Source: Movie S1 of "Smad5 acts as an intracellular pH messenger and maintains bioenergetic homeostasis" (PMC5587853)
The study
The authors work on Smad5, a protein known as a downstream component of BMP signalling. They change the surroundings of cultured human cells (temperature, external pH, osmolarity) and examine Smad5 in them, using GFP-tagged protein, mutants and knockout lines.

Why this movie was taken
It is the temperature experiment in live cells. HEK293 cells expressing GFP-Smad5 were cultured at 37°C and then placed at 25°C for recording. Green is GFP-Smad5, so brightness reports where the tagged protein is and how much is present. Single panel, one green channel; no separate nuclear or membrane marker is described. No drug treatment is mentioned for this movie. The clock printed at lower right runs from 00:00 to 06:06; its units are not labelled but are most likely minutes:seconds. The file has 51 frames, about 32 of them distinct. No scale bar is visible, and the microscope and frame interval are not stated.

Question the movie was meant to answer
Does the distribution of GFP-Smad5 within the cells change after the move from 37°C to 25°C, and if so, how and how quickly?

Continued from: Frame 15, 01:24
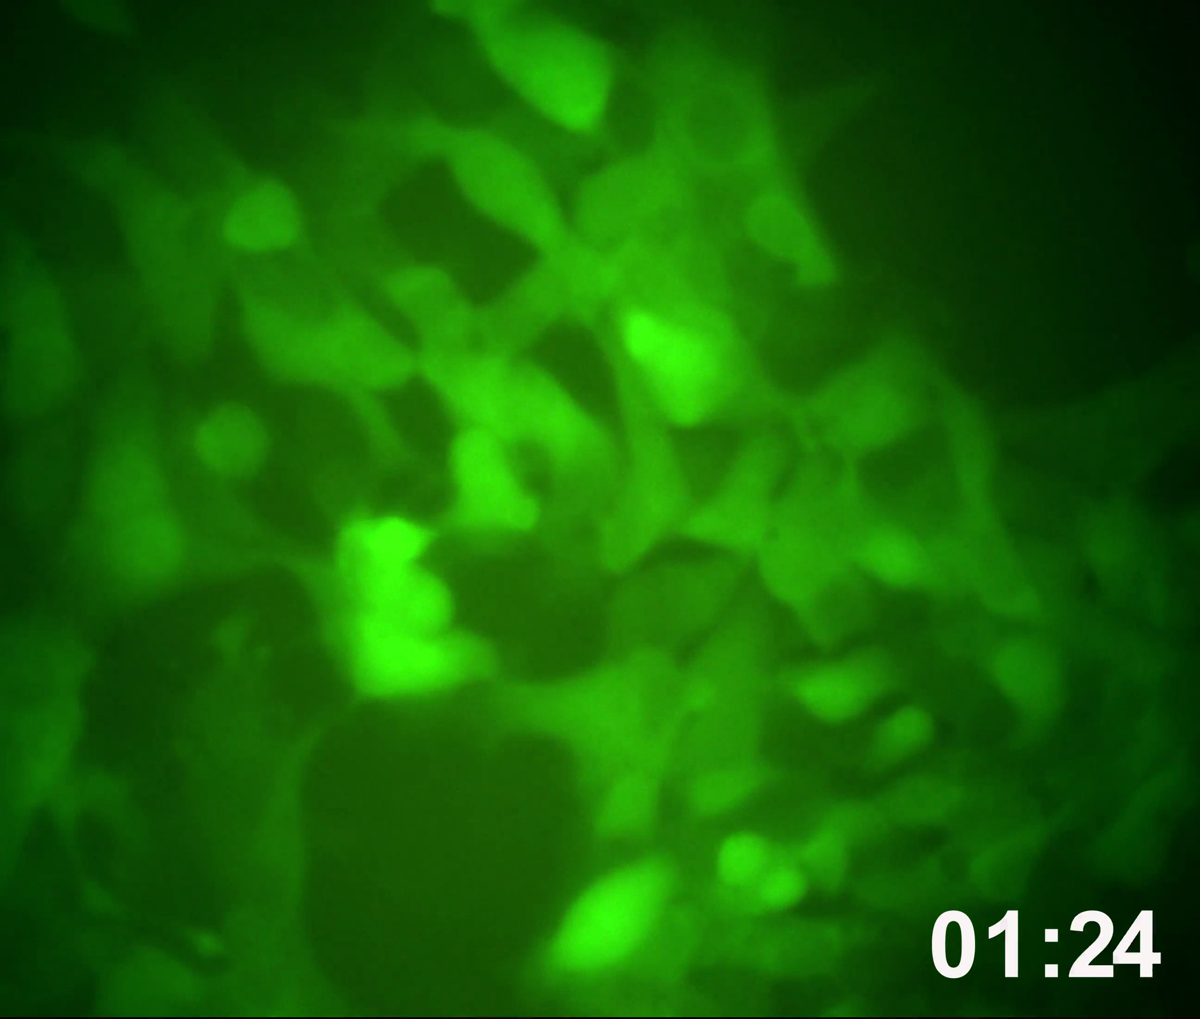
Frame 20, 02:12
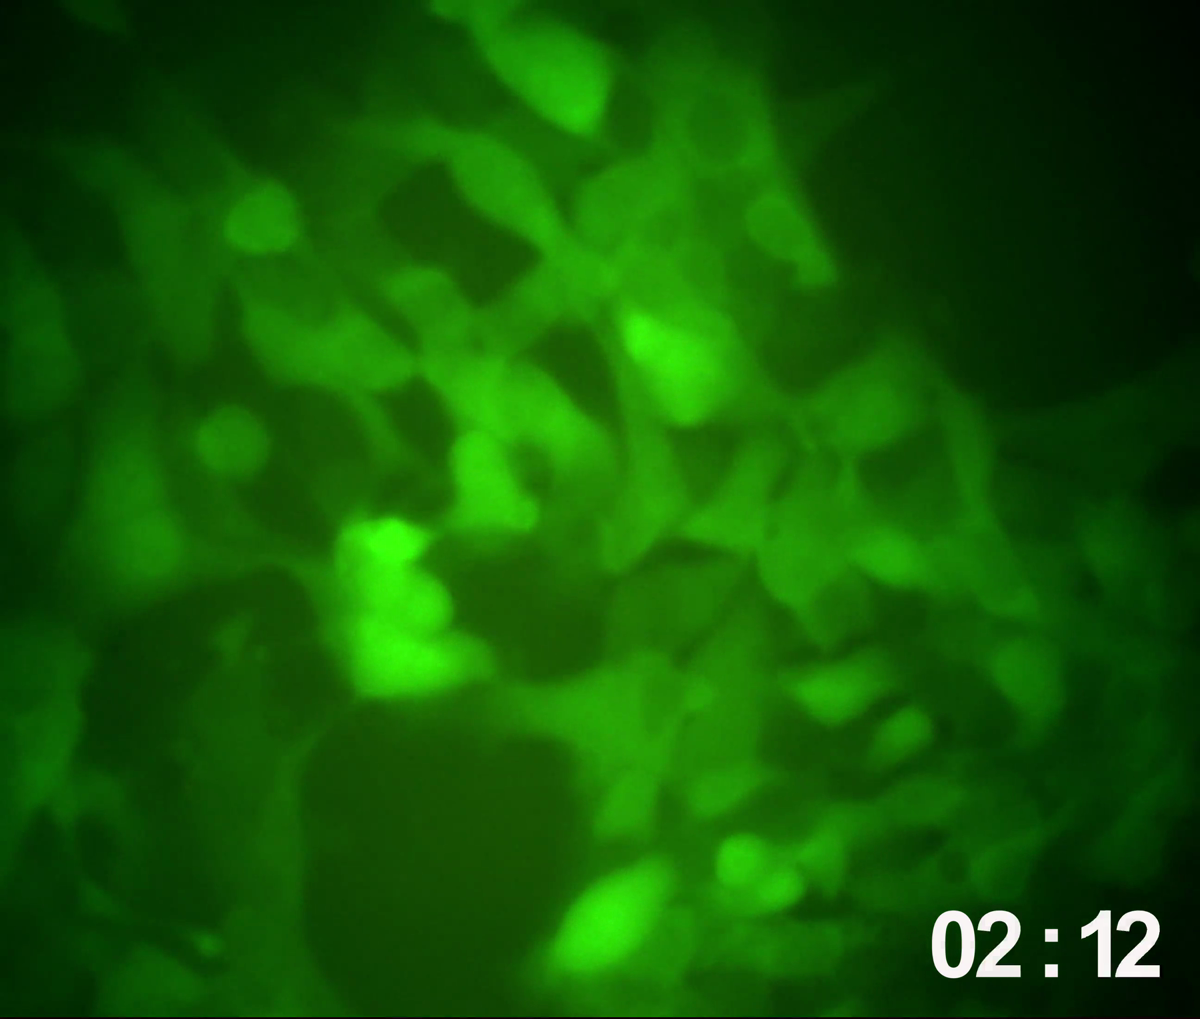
GFP-Smad5 is probably leaving nuclei, or being held less there, in several cells. The nucleus of the broad upper cell is now dimmer than its surroundings, similar round, dim areas are emerging in the crowded cells beside it, and the dim cell near the small bright pair begins to show one. The nuclear-rich cells give the complementary sign: the pair's two bright nuclei and those of the tapering outer cell are blending into cytoplasm that is catching up in brightness. The shared direction fits net export, reduced import or weaker nuclear retention; in other systems Smads exit through exportin-dependent transport. Cooling could tip that balance, possibly through cytosolic pH, since alkaline cytosol speeds Smad5 export in cultured cells (PMC12494554).

The evidence is still modest. Haze is falling, which can reveal a pre-existing dark nucleus, but it would not make a bright nucleus fade into its cytoplasm. Most spindle-shaped cells remain evenly filled, and their shapes are stable.

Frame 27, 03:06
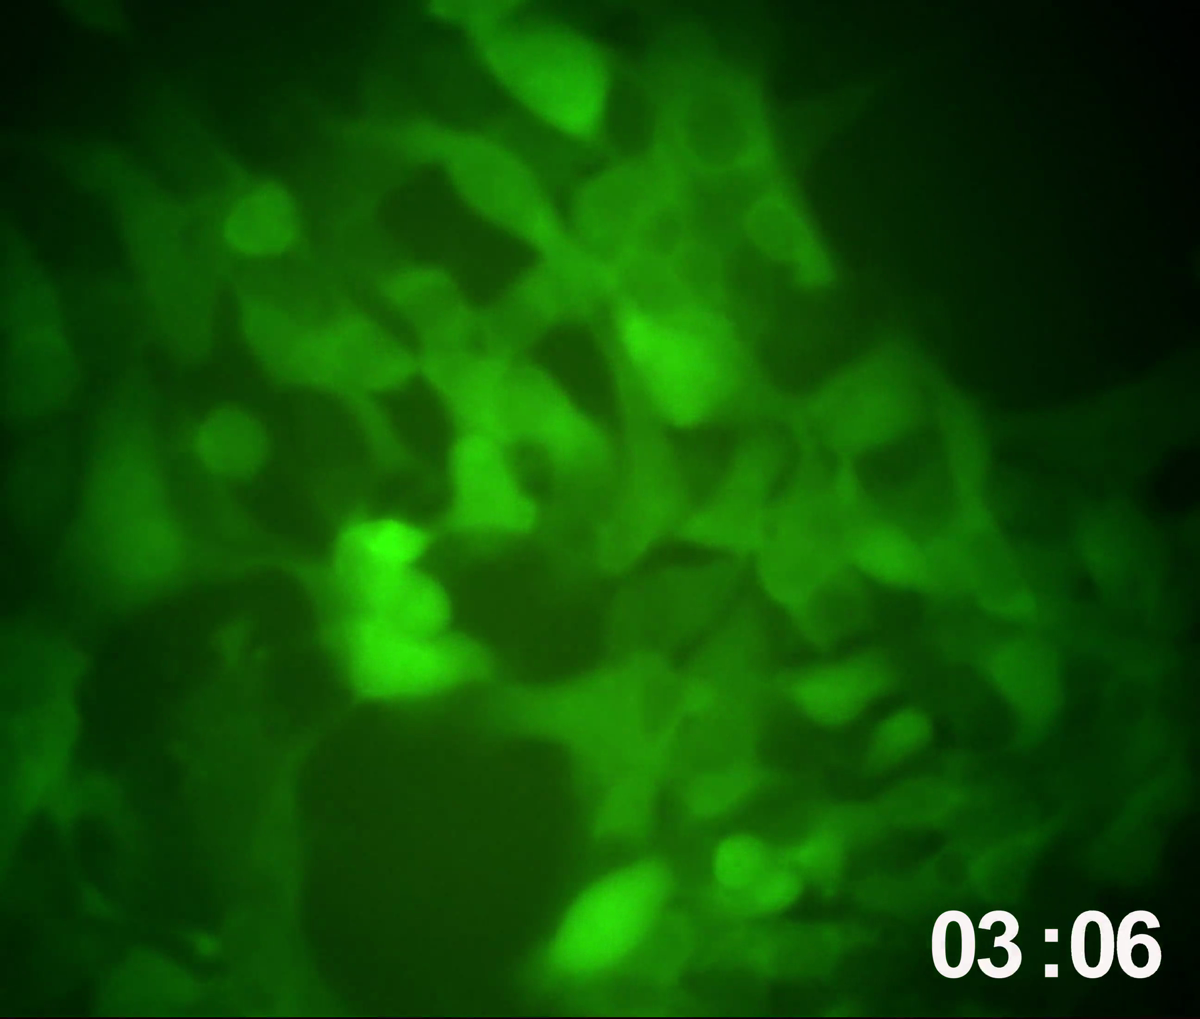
GFP-Smad5 is continuing to thin out in nuclei relative to cytoplasm, slowly and without a field-wide switch. The broad upper cell keeps its round, dim nucleus within a brighter surround, with more contrast than at 02:12, and the crowded cells below it show similar nuclei. The dim cell beside the small bright pair shows one faintly. In the tapering outer cell, which began with two bright nuclei, the upper one has almost merged with the cytoplasm and only the lower still stands out; the small pair's nuclei have faded toward their cytoplasm too. Because these changes progress in the same places, they are unlikely to be flicker. Export now outpaces import, or Smad5 is held less tightly in the nucleus; cooling might cause this through altered protein charge or binding, which the movie does not measure.

Many spindle-shaped HEK293 cells remain evenly filled, so cells either differ in response or hide it under out-of-focus cytoplasm. The overall signal falls in cells and gaps together, so it does not show Smad5 loss. Stable cell shapes argue against gross shrinkage creating the contrast.

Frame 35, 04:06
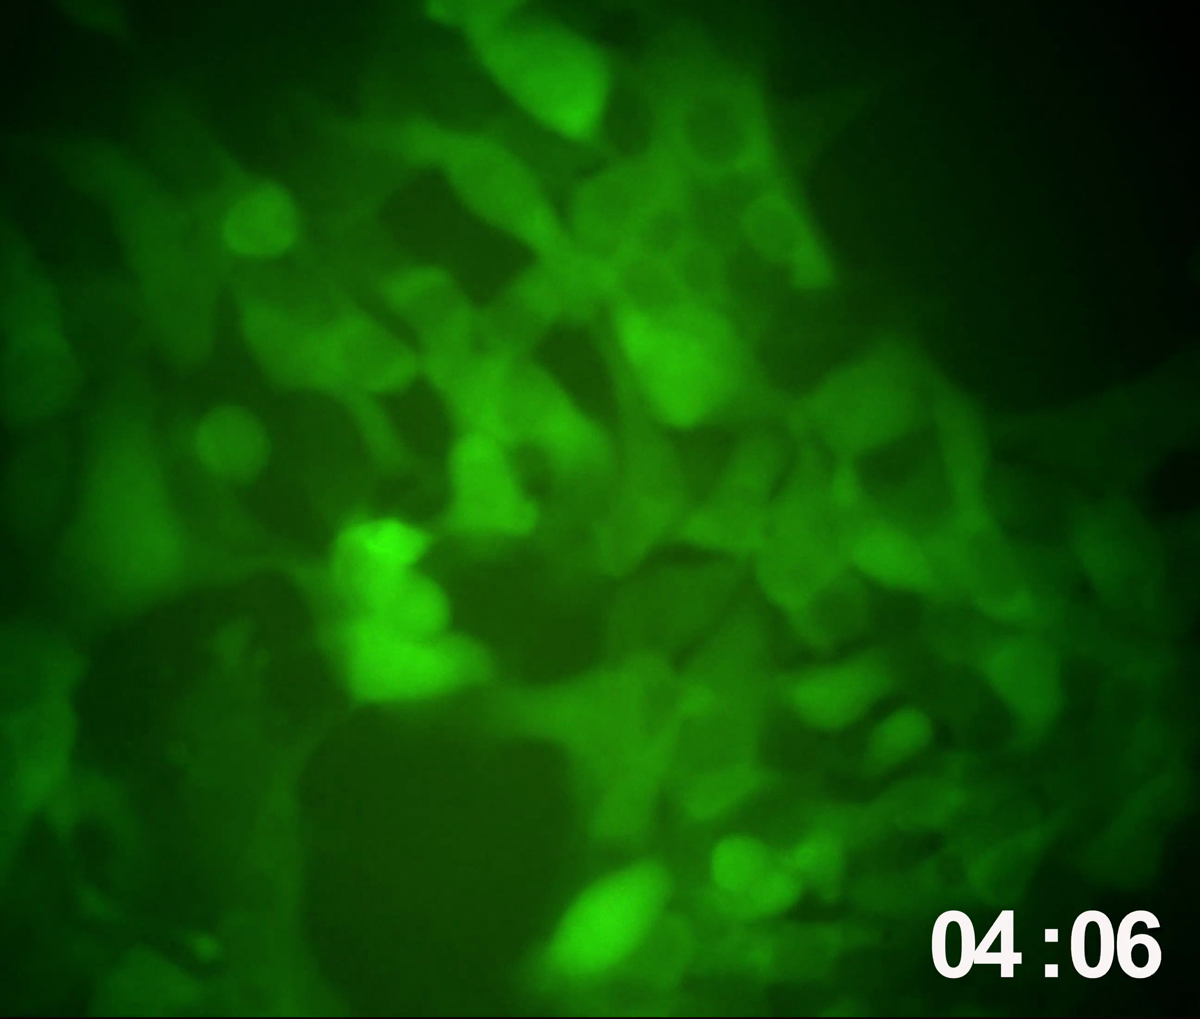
GFP-Smad5 is now depleted from the nuclei of more cells, which makes a shared shift toward the cytoplasm convincing. The nucleus of the broad upper cell is clearer against its brighter surround. Similar round, dim nuclei have emerged in the crowded cells below it, faintly in a polygonal cell across the cluster, and in a cell near its outer edge. The tapering outer cell now looks almost evenly filled, its two initially bright nuclei lost into the cytoplasmic signal, and the small pair is heading the same way. Cell edges are no sharper than at 03:06 and the gaps are about as bright, so better focus or reduced haze explains the pattern poorly.

The change builds gradually, as expected if nuclear export outpaces import, or nuclear retention weakens, while molecules keep passing through the pores. Cooling may drive this through cytosolic pH and Smad5's charge, but neither is measured here. The response remains uneven: the brightest cells still look filled, perhaps because thick cytoplasm masks their nuclei. Stable cell shapes still argue against gross shrinkage as the cause.

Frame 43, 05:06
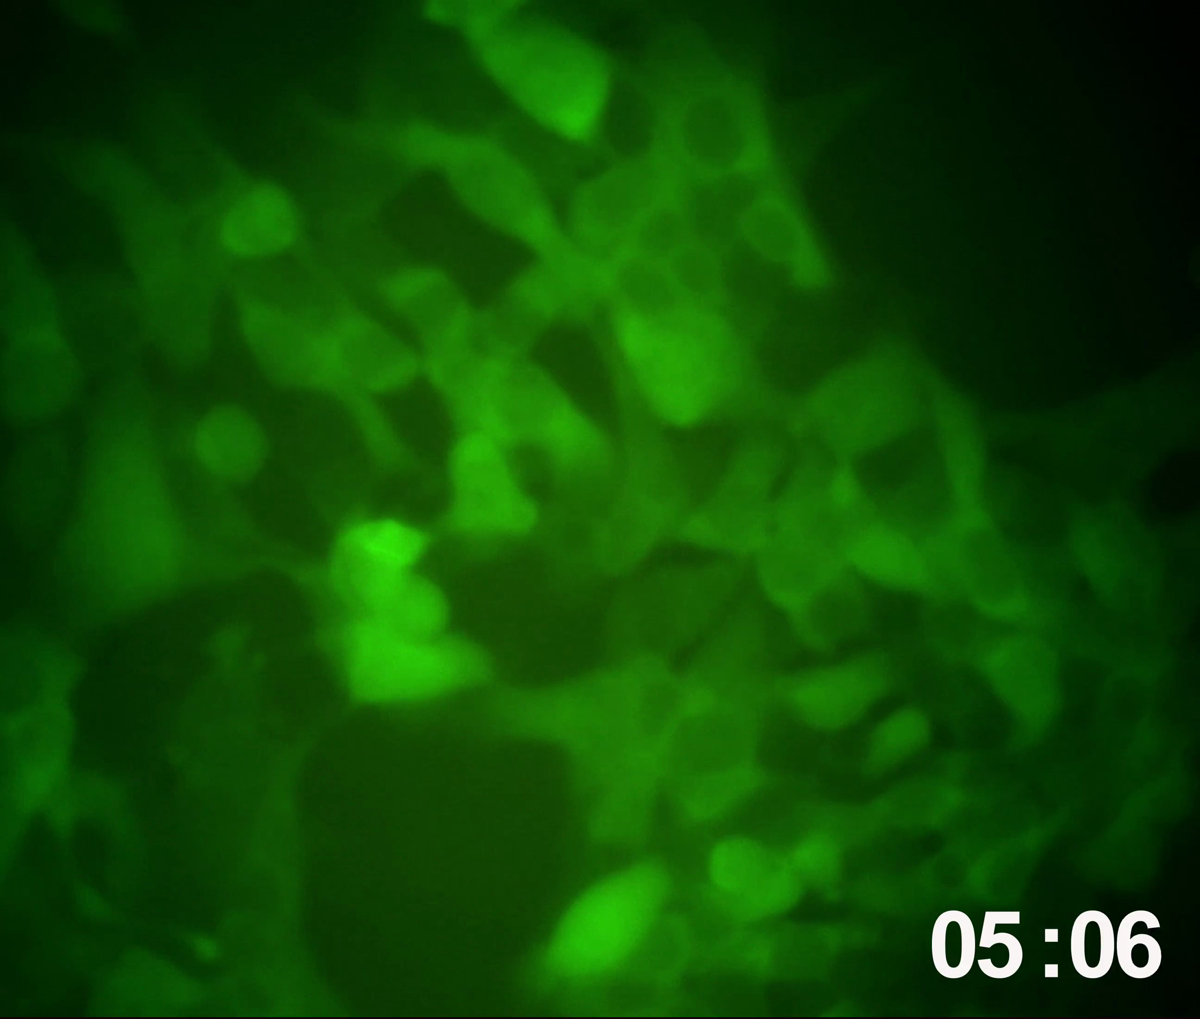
GFP-Smad5 is now depleted from the nuclei of many HEK293 cells, so net movement into the cytoplasm looks like a shared response. The broad upper cell and several crowded neighbours show round, dim nuclei inside brighter cytoplasmic rims, and similar nuclei now appear in polygonal cells across the cluster and toward its lower edge. In the small pair, cytoplasm has nearly caught up with the two initially bright nuclei, so their edges are dissolving. The contrast builds progressively in the same places, as expected if export exceeds import, or nuclear retention weakens, while the protein keeps exchanging through the pores.

Dimming alone would not create these differences within cells, and cell borders are no sharper than at 04:06, so a change of focus is an unlikely main cause. The bright rims are probably perinuclear cytoplasm rather than Smad5 bound to the nuclear envelope, which this resolution cannot separate. The brightest cells still look filled, through masking by thick cytoplasm or a weaker response. Cell shapes hold, so gross shrinkage remains an unlikely cause.

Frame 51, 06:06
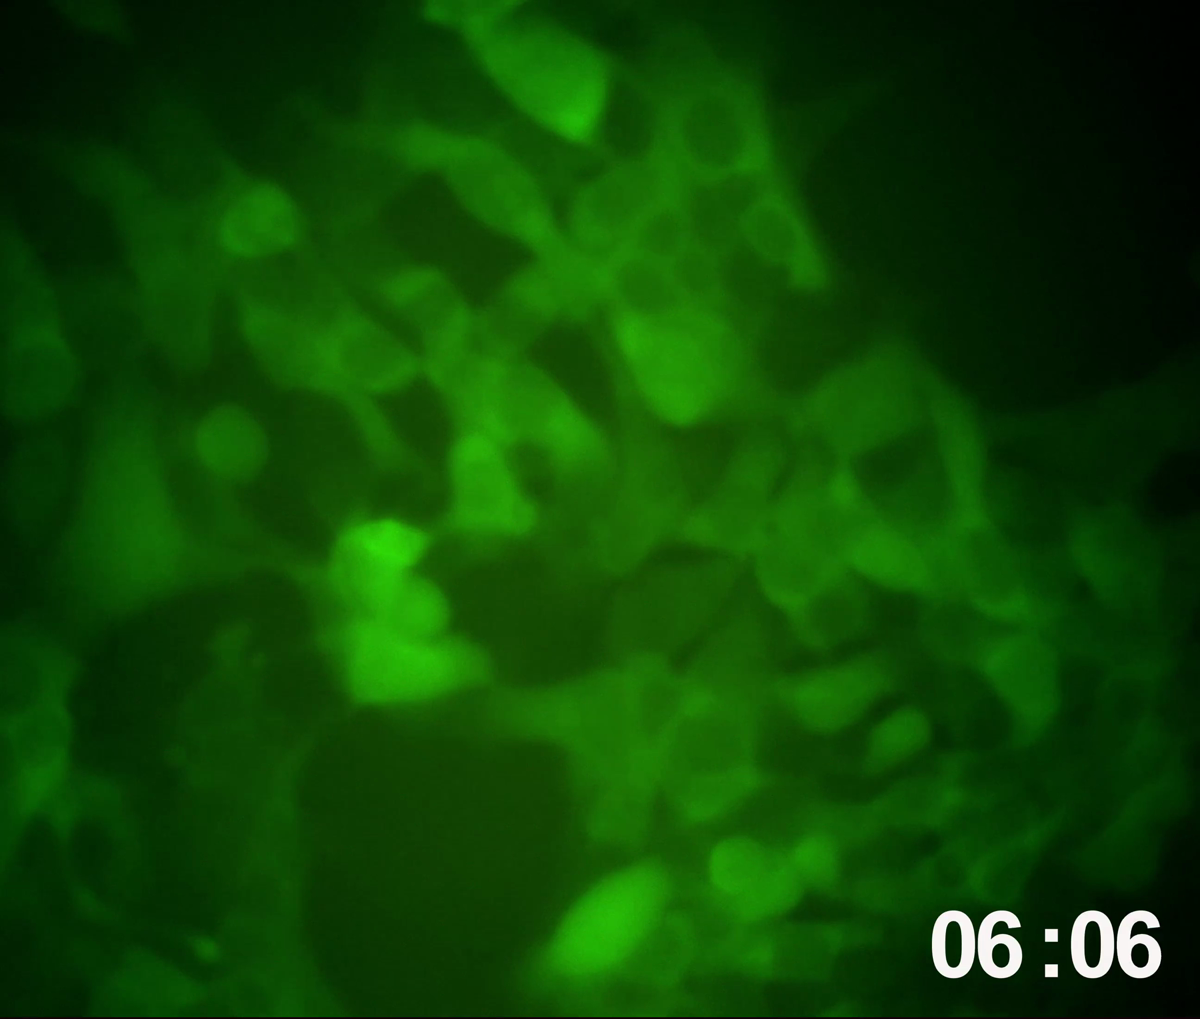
GFP-Smad5 continues to shift slowly out of nuclei. The broad upper cell has nearly levelled off, its contrast much as at 04:06 and 05:06, but a crowded neighbour below it and polygonal cells across the cluster show still darker nuclei, including the one below the small rounded bright cell. The small pair's initially bright nuclei are now only slightly brighter than their cytoplasm, and the tapering outer cell is almost uniform. Some cells may thus be nearing a new balance of import, export and retention while others are still changing; the recording ends before the population reaches a plateau.

The brightest cells still look filled, so the response is either uneven or masked by thick cytoplasm. Because cells and gaps dim together, only the nuclear-to-cytoplasmic contrast is informative; it supports a gradual net shift out of nuclei, probably triggered by cooling. Without a 37°C control, a nuclear marker or a pH measurement, this movie cannot prove that cause or mechanism, and the clock leaves the true rate unknown.

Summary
In other cells, receptor-regulated Smads shuttle continually through nuclear pores, so their location reflects the balance of import, export and retention by partners. These HEK293 cells start from different balances (00:00): most have GFP-Smad5 spread evenly, while some, including a tapering outer cell and a small bright pair, hold probable nuclei brighter than their cytoplasm. That pattern largely holds through 01:12. From about 01:24 both kinds move the same way: initially bright nuclei fade toward their cytoplasm, and initially even cells develop dim nuclei, clearly by 03:06 to 04:06 and in many cells by 05:06 to 06:06. The simplest reading is that export gradually outpaces import, or nuclear retention weakens. Cooling might cause this through cytosolic pH, since raised pH speeds Smad5 export in cultured cells (PMC12494554), but pH was not measured here. Cells and cell-free gaps brighten and dim together, so overall brightness does not report Smad5 synthesis or loss. Most cells keep their contacts and approximate shapes, and the brightest never show a clear nucleus.

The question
Yes for the distribution, only in part for cause and speed. GFP-Smad5 shifts from nuclear-rich or even toward the cytoplasm during recording at 25°C. The small pair's nuclei go from about 1.7 to 1.9 times their cytoplasm to about 1.2 times, and the broad upper cell's nucleus from about equal to roughly two-thirds, after subtracting the glow of a cell-free gap; without a nuclear marker and with out-of-focus light these are rough values. The change is gradual, detectable from about 01:24 and still progressing in many cells at 06:06. Sharper focus is a poor explanation, because cell borders do not sharpen consistently and bright nuclei fade instead of standing out. Dimming alone is also a poor one: in the same study's acid recording the image dims too, yet nuclei become brighter relative to cytoplasm. True speed is unknown, because the clock counts playback time and the delay after cooling is not stated. Without a 37°C control, the movie cannot establish cooling as the cause.

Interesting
Neighbouring cells start and end differently: some go from bright to even nuclei, others from even to dim, while the brightest look filled throughout. Cytosolic pH changes through the cell cycle (PMC10281514), so cells may begin at different set points, a guess; for the brightest cells I favour masking by thick cytoplasm. Confocal imaging with nuclear and pH markers would separate these.

Depleted nuclei remain visibly fluorescent at 06:06. A retained pool, perhaps bound to chromatin or Smad4, is possible, but out-of-focus cytoplasm could give the same signal; confidence is low. Confocal photobleaching and fractionation of endogenous Smad5 could test it, and rewarming would show whether the shift reverses.

The small pair near the lower edge seems to broaden between 00:00 and 06:06, probably because cytoplasm around its two bright nuclei catches up in brightness, not because the cells spread. A lone round cell beside the tapering outer cell stays bright and unchanged; it might be mitotic, with no nuclear envelope to export Smad5 across, or simply rounded and thick. A DNA and membrane marker would test both.

